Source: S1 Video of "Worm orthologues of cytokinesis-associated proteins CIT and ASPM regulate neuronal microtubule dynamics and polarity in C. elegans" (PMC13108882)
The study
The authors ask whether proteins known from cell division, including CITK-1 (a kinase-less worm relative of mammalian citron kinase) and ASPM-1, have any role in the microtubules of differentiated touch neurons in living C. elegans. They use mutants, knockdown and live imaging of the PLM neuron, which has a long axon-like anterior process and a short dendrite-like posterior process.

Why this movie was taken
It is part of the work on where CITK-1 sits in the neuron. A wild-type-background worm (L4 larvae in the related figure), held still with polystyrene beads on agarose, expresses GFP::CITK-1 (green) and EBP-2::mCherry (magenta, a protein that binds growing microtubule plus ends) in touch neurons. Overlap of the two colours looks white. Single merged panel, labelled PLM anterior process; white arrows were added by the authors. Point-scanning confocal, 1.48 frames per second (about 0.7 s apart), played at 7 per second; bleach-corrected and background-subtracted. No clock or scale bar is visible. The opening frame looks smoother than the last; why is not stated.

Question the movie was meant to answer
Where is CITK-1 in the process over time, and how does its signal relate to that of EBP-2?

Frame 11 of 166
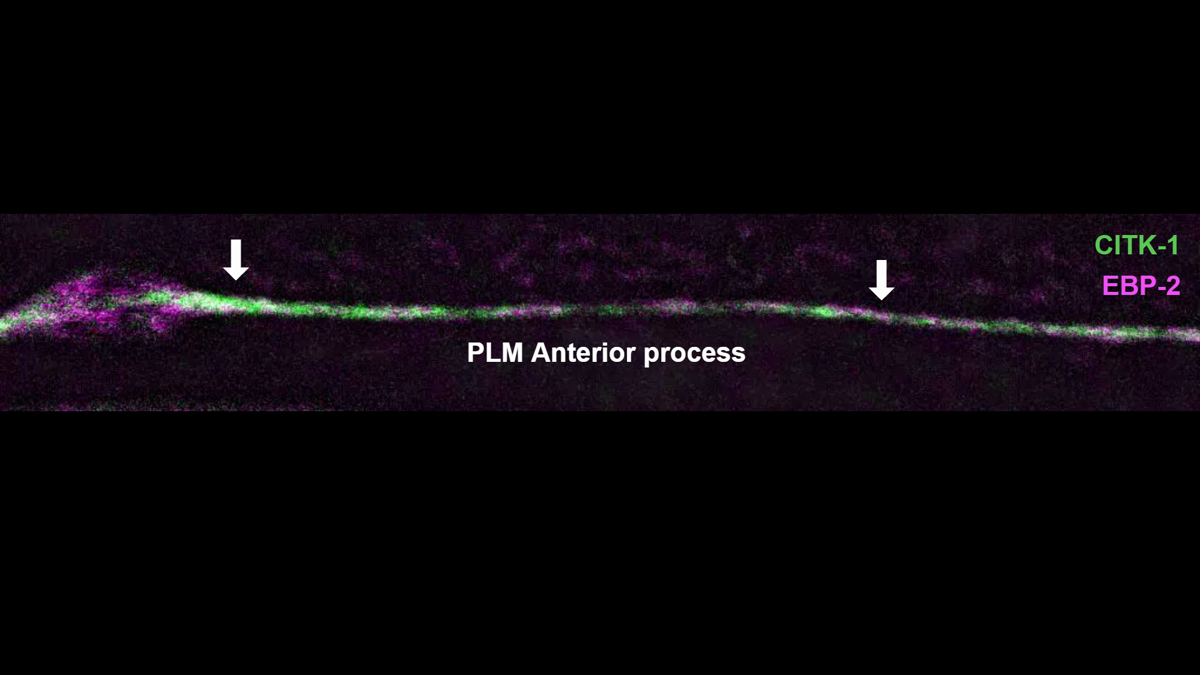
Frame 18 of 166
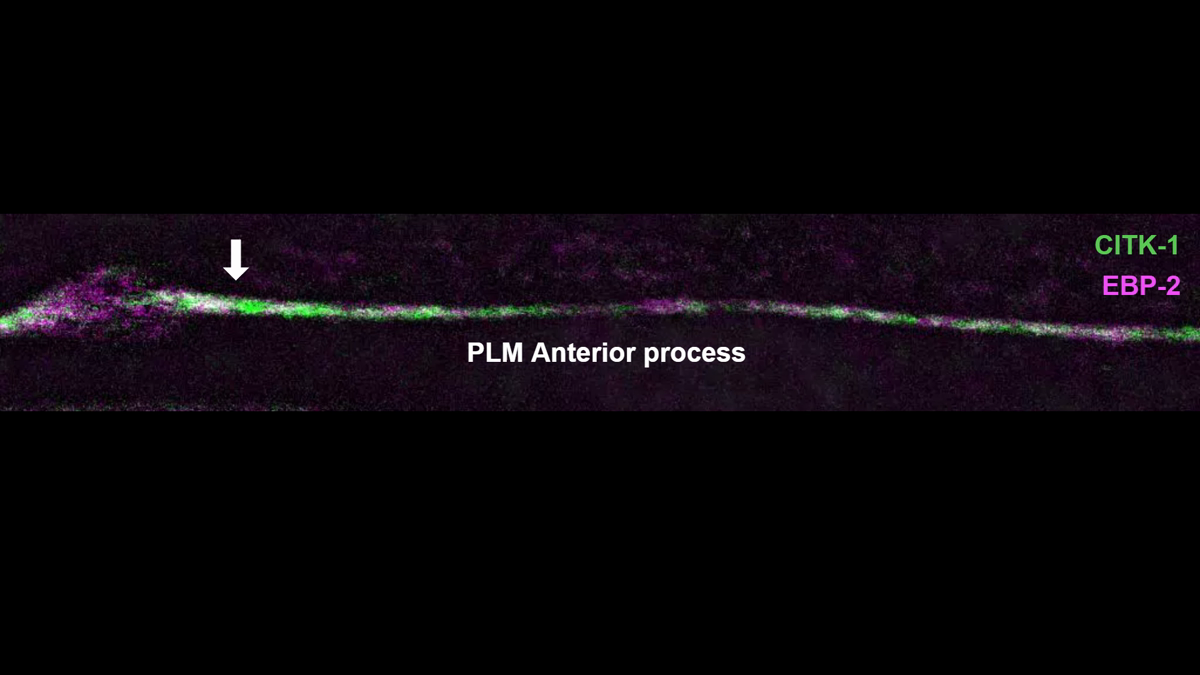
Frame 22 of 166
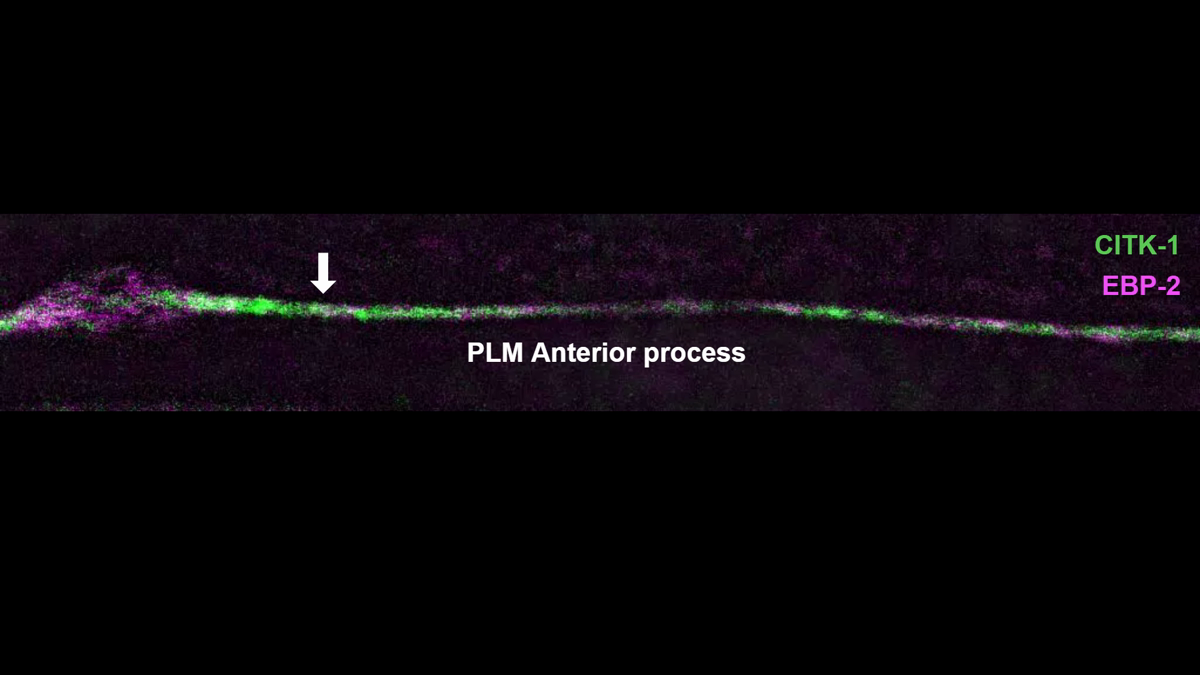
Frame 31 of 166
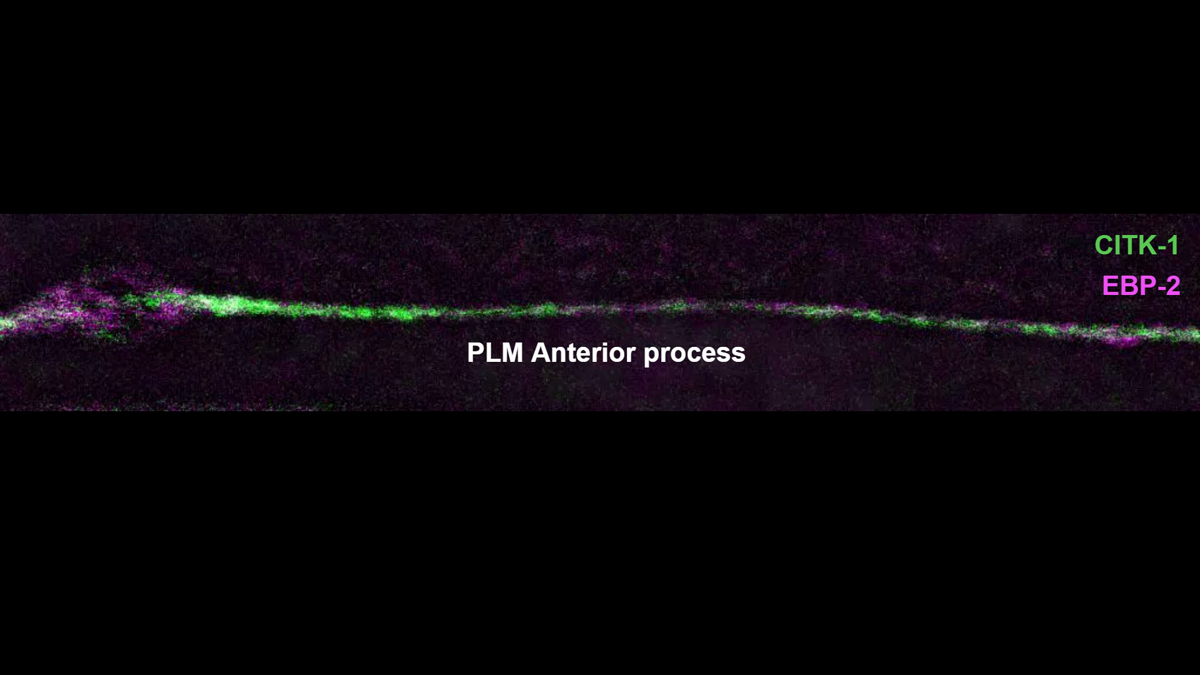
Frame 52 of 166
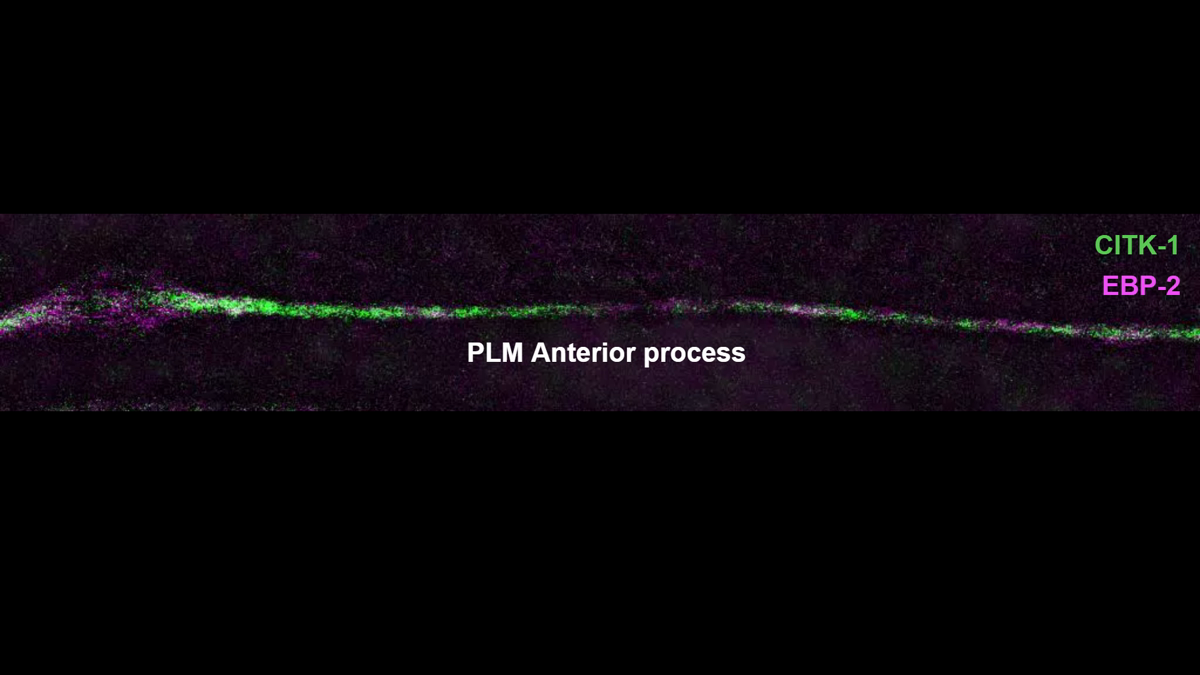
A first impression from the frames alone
CITK-1's brightest patch steps outward in two successive runs from the same start zone. Seen: in frames 10-27 and again in 35-52 the brightest CITK-1 patch lies farther from the cell body in successive acquisitions, by roughly half to one and a half process-widths each time, while the cell body stays almost still. In frames 14, 18 and 22 the inner edge of the patch is sharp and moves outward. Established: growing ends in this process point mostly outward, and anterograde motors also move outward. Inference: CITK-1 may ride or follow growing microtubules, be carried by a motor, or occupy neighbouring sites in turn. For a relative of a midbody protein, directed movement in a non-dividing neuron would be unexpected. There are few steps and noise is high, so the order is moderately secure and the cause is open.

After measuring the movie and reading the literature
CITK-1 patch steps outward, barely beyond chance
In one worm touch neuron the brightest patch of a cell-division-related protein shifts outward twice near the cell body, but this is close to what flickering brightness could give, and the authors already describe this protein moving outward in this movie.

The tests that would settle this cannot be run here: kymographs from many animals, a soluble-GFP control and motor mutants. Two that could be run went against a clean directed movement. Counting all green runs along the process gives 3 outward and 3 inward, the longest inward. And the correlation test, applied to EBP-2 near the cell body, failed to show the outward comets expected there, so it is an insensitive instrument.

What is seen: the start of the PLM anterior process carries a standing CITK-1 enrichment, whose brightest point steps outward twice, 212-230-250-259 px and 221-229-250-254-265 px, each time returning, while the cell body does not shift along x. That is two runs in one cell, from four and five real images among 39. The steadily advancing inner edge in frames 14-22 is not confirmed. In the image after the first run another patch becomes brightest while a lesser one lies further out at 274 px, so the "return" is partly peak swapping.

How far beyond chance? Within the first 15 images P is about 0.01; over the whole movie about 0.12, and surrogates give two runs one way or the other in 53%. Heavier smoothing removes the runs. For it: CITK-1 correlation near the cell body is outward-biased in the first 20 images (p <= 0.002), with P 0.01 after correcting for the search and linear detrending. Against it: this becomes 0.11 with quadratic detrending, the favoured shift is smaller than most run steps, and later images show no bias. Other segments disagree: outward at x 560-820, inward at x 820-1100.

Cause is untested. The patch is mostly green, the EBP-2 peak does not follow it, and the channels correlate least here. That argues against plus-end riding for this patch only; motor transport, a mobile pool, bleaching-shape change and chance remain. Speed is a guess, since there is no scale bar.

The paper already says EBP-2-colocalised CITK-1 comets move away from the cell body, and its first arrow series lies over this site during the first run. Fig 6, the only figure of this experiment, gives stills and correlations but no CITK-1 kymograph; the reviewer response argues from colocalisation. The only other movie is of ASPM-1 and is not a repeat. The outward direction is thus the authors' own claim, and the extra two-run pattern is barely beyond chance.

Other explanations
1) Real outward movement of CITK-1-rich segments by a motor or a mobile pool: about 32%. FOR: the early outward correlation and followed patch above. AGAINST: one cell, window picked after seeing the runs, favoured shift (2-8 px) smaller than most run steps, later images show none, inward lean at x 820-1100. No motor mutant or soluble GFP is available to separate motor from pool.
2) CITK-1 riding EBP-2-marked ends, the authors' reading, for this patch: about 8%. FOR: the authors' arrow is at x 211, 235, 322 px over the same site in frames 1-28, overlapping run 1; the channels correlate at zero offset in all four regions over the whole movie. AGAINST: that correlation is weakest here (r 0.10 and z 1.5 early; 0.12 and z 2.8 overall), possible bleed-through was not tested, the magenta peak does not follow (211, 198, 207, 226; then 234, 219, 209, 206, 236), no CITK-1 lag behind EBP-2 is found, and the arrow is 60-70 px ahead of the patch in acquisitions 4-5. With about 0.04 um/px guessed from cell-body size, the patch would move about 0.9 um/s, fast for microtubule growth; no scale bar, so untested.
3) Profile drift from uneven bleaching or clipping: about 15%. FOR: threefold loss of green; search-corrected significance is lost after quadratic detrending. AGAINST: does not explain the returns; only 1-4% of proximal process pixels clipped.
4) Lateral sample drift: excluded for x; focus change was not tested.

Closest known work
Nearest: PMC13108882 (opened), the source: same movie, protein and outward direction; it describes EBP-2-colocalised comets. Left as new is only a mostly EBP-2-poor patch with two runs and a return, in 1 cell. PMC10470942 (opened at passages): same approach, PLM EBP-2::GFP tracks and GFP::RAB-3 transport; the passages do not concern CITK-1. PMC9005196 (opened at passages): PLM EBP-2 comets before and after injury; passages do not concern CITK-1. PMC4821246 (abstract opening only): citron kinase at the midbody in dividing cells. Six searches returned no other report of a citron protein moving in a live neuron.

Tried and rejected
Lateral drift. Clipping as main cause. EBP-2 leading the patch by a fixed distance: best offset is zero. A general outward CITK-1 flow: segments disagree. My first conclusion, that real outward drift was slightly likelier than chance, was dropped after counting runs in all windows and correcting for the search. A first shuffle test returned no output and was rewritten.

